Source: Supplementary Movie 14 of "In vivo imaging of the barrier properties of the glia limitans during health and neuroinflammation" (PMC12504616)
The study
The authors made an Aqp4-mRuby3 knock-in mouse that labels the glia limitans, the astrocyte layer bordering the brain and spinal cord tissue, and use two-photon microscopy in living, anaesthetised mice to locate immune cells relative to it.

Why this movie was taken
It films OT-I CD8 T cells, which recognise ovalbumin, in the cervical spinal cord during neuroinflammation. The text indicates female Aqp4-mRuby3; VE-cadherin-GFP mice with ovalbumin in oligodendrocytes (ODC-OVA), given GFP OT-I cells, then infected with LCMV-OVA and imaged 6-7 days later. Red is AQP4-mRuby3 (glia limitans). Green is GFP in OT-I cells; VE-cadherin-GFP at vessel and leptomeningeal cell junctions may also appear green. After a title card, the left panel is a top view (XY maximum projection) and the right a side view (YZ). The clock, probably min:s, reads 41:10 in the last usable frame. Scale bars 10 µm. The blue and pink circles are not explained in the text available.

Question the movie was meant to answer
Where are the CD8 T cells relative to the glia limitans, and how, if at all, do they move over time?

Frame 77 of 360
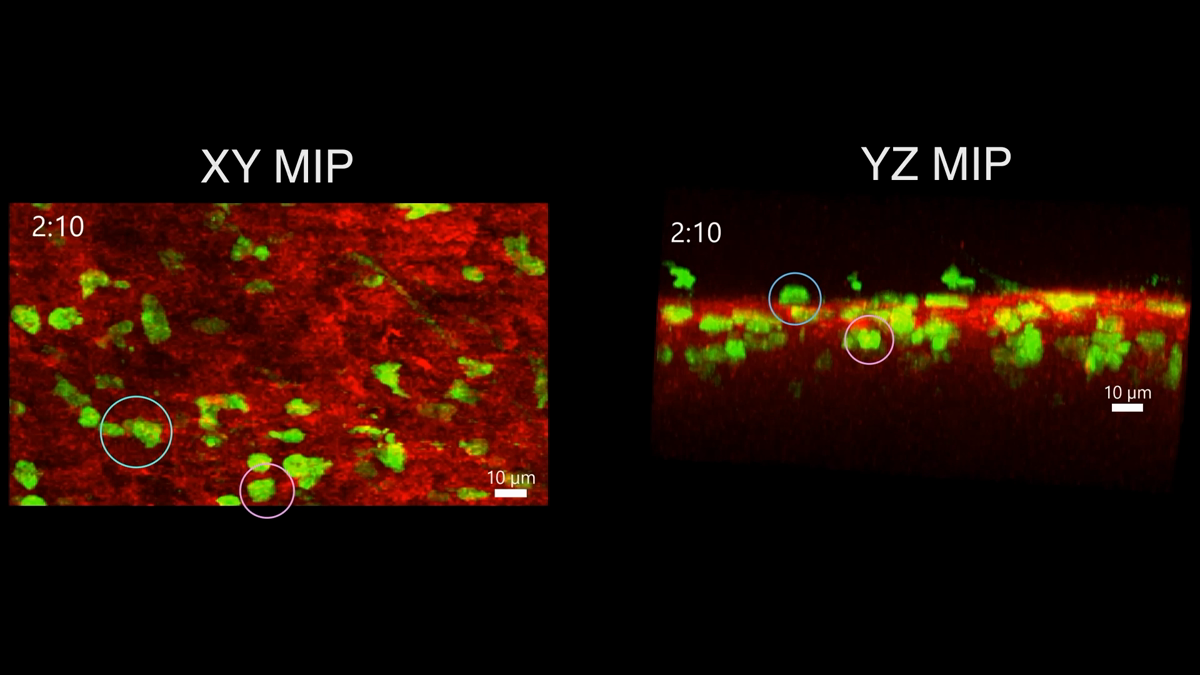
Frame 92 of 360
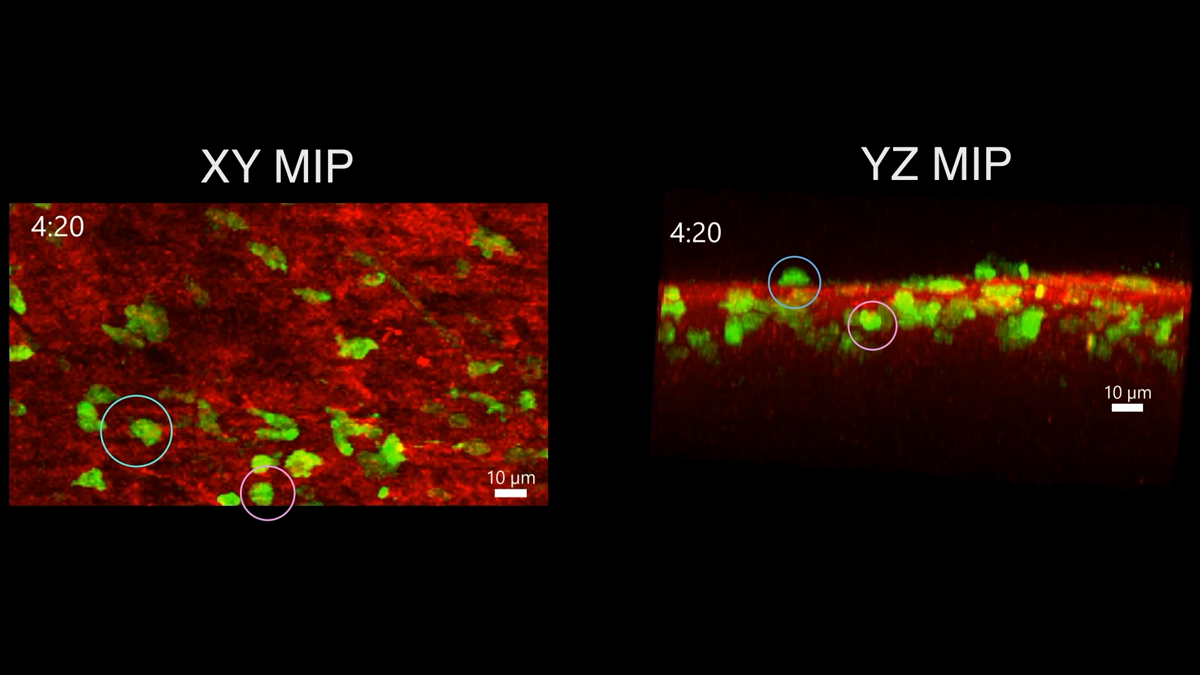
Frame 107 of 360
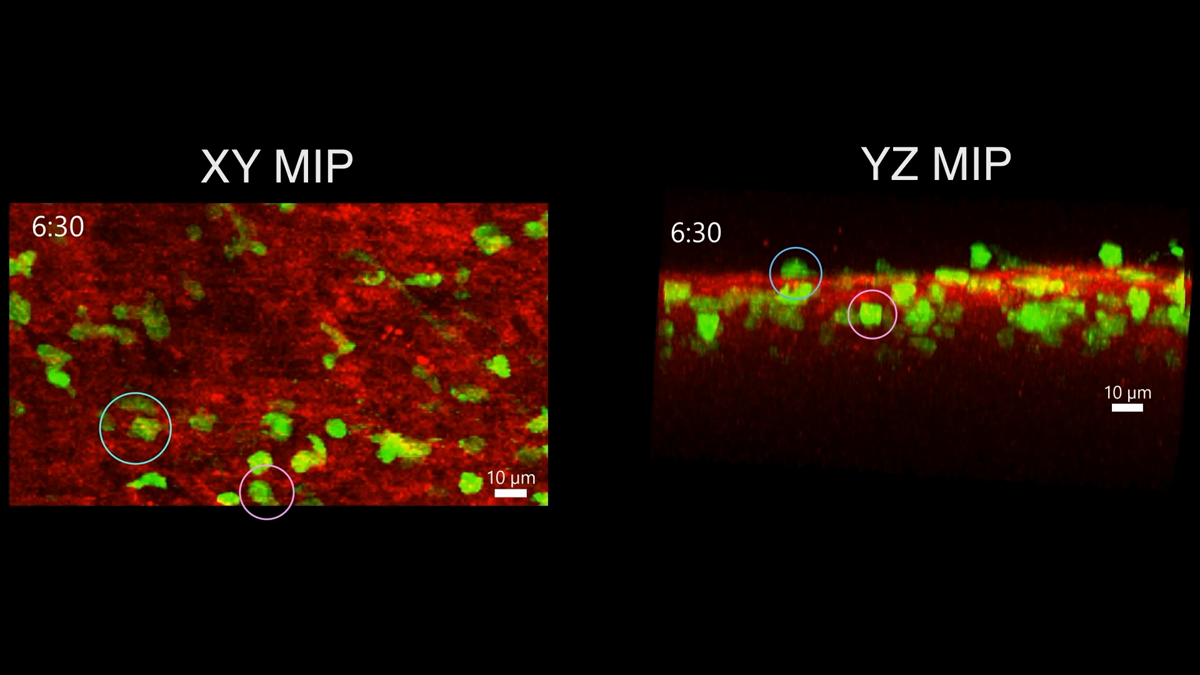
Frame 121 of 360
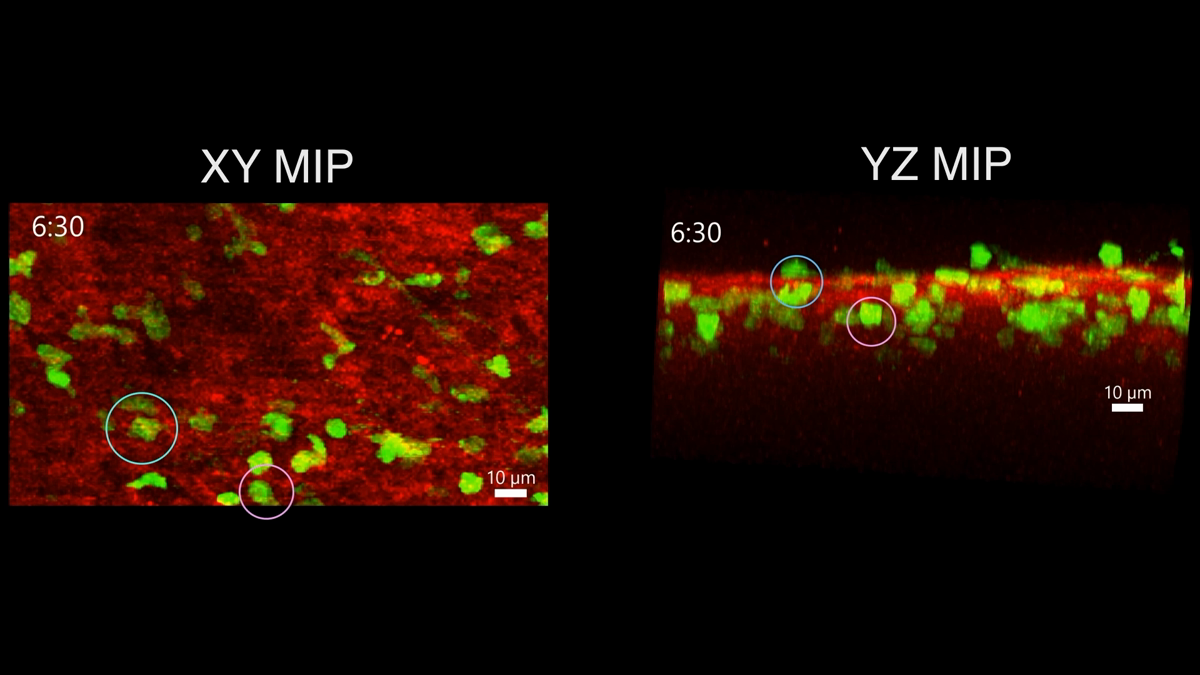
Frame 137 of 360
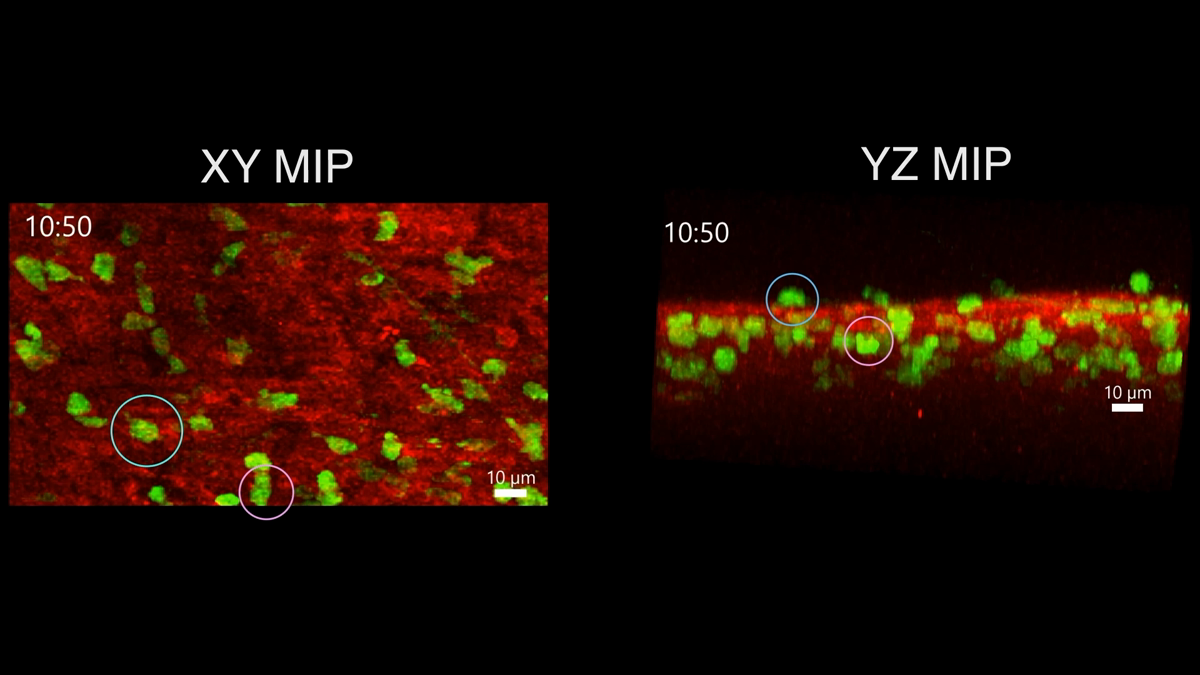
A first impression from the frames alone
A deep T-cell hub around which lobed clusters form and break up repeatedly. Seen: bright GFP occupies nearly the same along-axis position at almost every readable step. Broad or many-lobed clusters surround it at 2:10, 6:30, 10:50, 32:30 and 39:00, with simpler shapes between. Inference: this could be one arrested T cell on a target or antigen-presenting cell that others visit, or a site that successive T cells occupy. Known from other work: antigen recognition can arrest T cells. The notes mention this cell late on, but not as a site of repeated clustering through the whole recording.

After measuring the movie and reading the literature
One parked T cell, not a repeated hub
One T cell beneath the spinal cord's astrocyte border stays put for the 41-minute film, but four of the five clusters reported around it have no counterpart in the top view, which shows a single gathering of about 15 minutes.

What cannot be tested comes first: depth contact needs raw sections, nothing labels antigen, calcium or partner cells, and the no-OVA movie is too short to compare.

CD8 T cells that meet antigen often stop, and several may gather on one antigen-bearing cell. The first reader saw a bright spot below the glia limitans in the side view, with lobed clusters forming and dissolving five times. The spot is real; repeated clustering is not supported.

The spot is present at 19 of 19 readable steps, with 0.64 µm SD along the cord and a depth of 12.5 ± 0.5 µm. The authors circled it as a parenchymal OT-I cell. Such stillness is ordinary here: it is 1 of 5 equally persistent objects in the top view, and Movie 15 from the same condition has 5-6. The paper plots reduced speed and displacement and attributes them to cognate antigen.

To ask whether cells touch it, it must be found from above. Side and top views share the horizontal axis (r = 0.87; three landmarks). The spot is a cell cut by the lower field edge, not the cell circled pink in the top view. The two pink circles mark different cells, 11-12 µm apart along the cord.

From above, green fills 10-14% of a 4-10 µm ring at all eight steps to 15:10, 29-60% at all eight from 17:20 to 32:30, and 2-14% at the last four. So one gathering occurs, visible as an elongated cell pushing in between neighbours. Only 1 of the 5 listed times, 32:30, falls within it. At the other four the ring is at baseline, its left half empty, and the side-view left lobes match cells 18-23 µm away. That they are projected overlap is inference, about 0.85.

Against this reading: 32:30 has truly close cells; a fixed neighbour lies within 2-3 µm early on and is the only right-hand source at 39:00; cells stacked directly over the core would be hidden from above; half the surroundings are out of field. My side-view crowding measure (0.28 at listed and unlisted times) also missed the real episode, so I give it little weight.

The nearest paper opened, PMC10511632, reports the same slowing in the same model; PMC4643016 shows arrest on antigen-presenting cells in malaria-infected brain. What is left is one 15-minute gathering in one movie, cause unknown. I score the repeated clusters as a projection artefact on an ordinary stationary cell.

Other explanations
1. Antigen-presenting or target-cell hub visited repeatedly. FOR: arrest fits OVA on oligodendrocytes; one real gathering. AGAINST: 1 episode in 20 steps, 4 of 5 listed times at baseline. Untested: APC, calcium, antigen. About 0.05.
2. Successive T cells occupying one site. FOR: 130 s sampling could miss an exchange. AGAINST: same small bright oval in the top view from 0:00 to 28:10, SD 0.64 µm. About 0.08.
3. Core is a dying cell or debris rather than a live arrested T cell. FOR: small, very bright, immobile. AGAINST: stable for 41 min, and the authors label the circled cell OT-I. Untested; about 0.1.
4. A single gathering of one or two motile cells with this cell and its neighbours, 17:20-32:30. FOR: 8 of 8 steps raised, visible by eye. AGAINST a functional contact: depth unknown, n = 1. Gathering in projection about 0.9; functional contact about 0.35.
5. Drift, focus or splicing. AGAINST: landmarks stay in register; 200 random shifts of the steps give no persistent objects.

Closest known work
Nearest opened: PMC10511632 (passages), same group and same ODC-OVA/LCMV-OVA/OT-I spinal cord model; reduced CD8 crawling speed above and below the pia in neuroinflammation; differs in having no glia limitans label. PMC12504616 (source, opened): the same slowing, with the glia limitans labelled. PMC4643016 (opened, passages): T cells arrest perivascularly in malaria-infected mouse brain, make long cognate contacts with CX3CR1+ cells and cluster around particular vessels; differs in site, disease and labelled partners. PMC8410835 and PMC5131904 (abstracts only): serial CTL hits on tumour cells; CD8 engagement of brain vasculature. Left as new: nothing established; one unproven 15-minute gathering and a panel-annotation mismatch.

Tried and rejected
Flipped-x, y and flipped-y axis mappings rejected. Yaw of the side view as the cause of the mismatched circles rejected: best lag 0-4 px for y bands from 254 px down; the top band fitted poorly. Gap-to-nearest-cell with fixed thresholds was unstable and replaced by ring coverage. The a check script crashed at 41:10 and its printed label "1-6 µm" is wrong (code: 4.4-10 µm); a check repeats it for all 20 steps at four thresholds with edge controls. Side-view annulus measure not sensitive to the real episode. Automatic circle finding failed in two top-view steps.

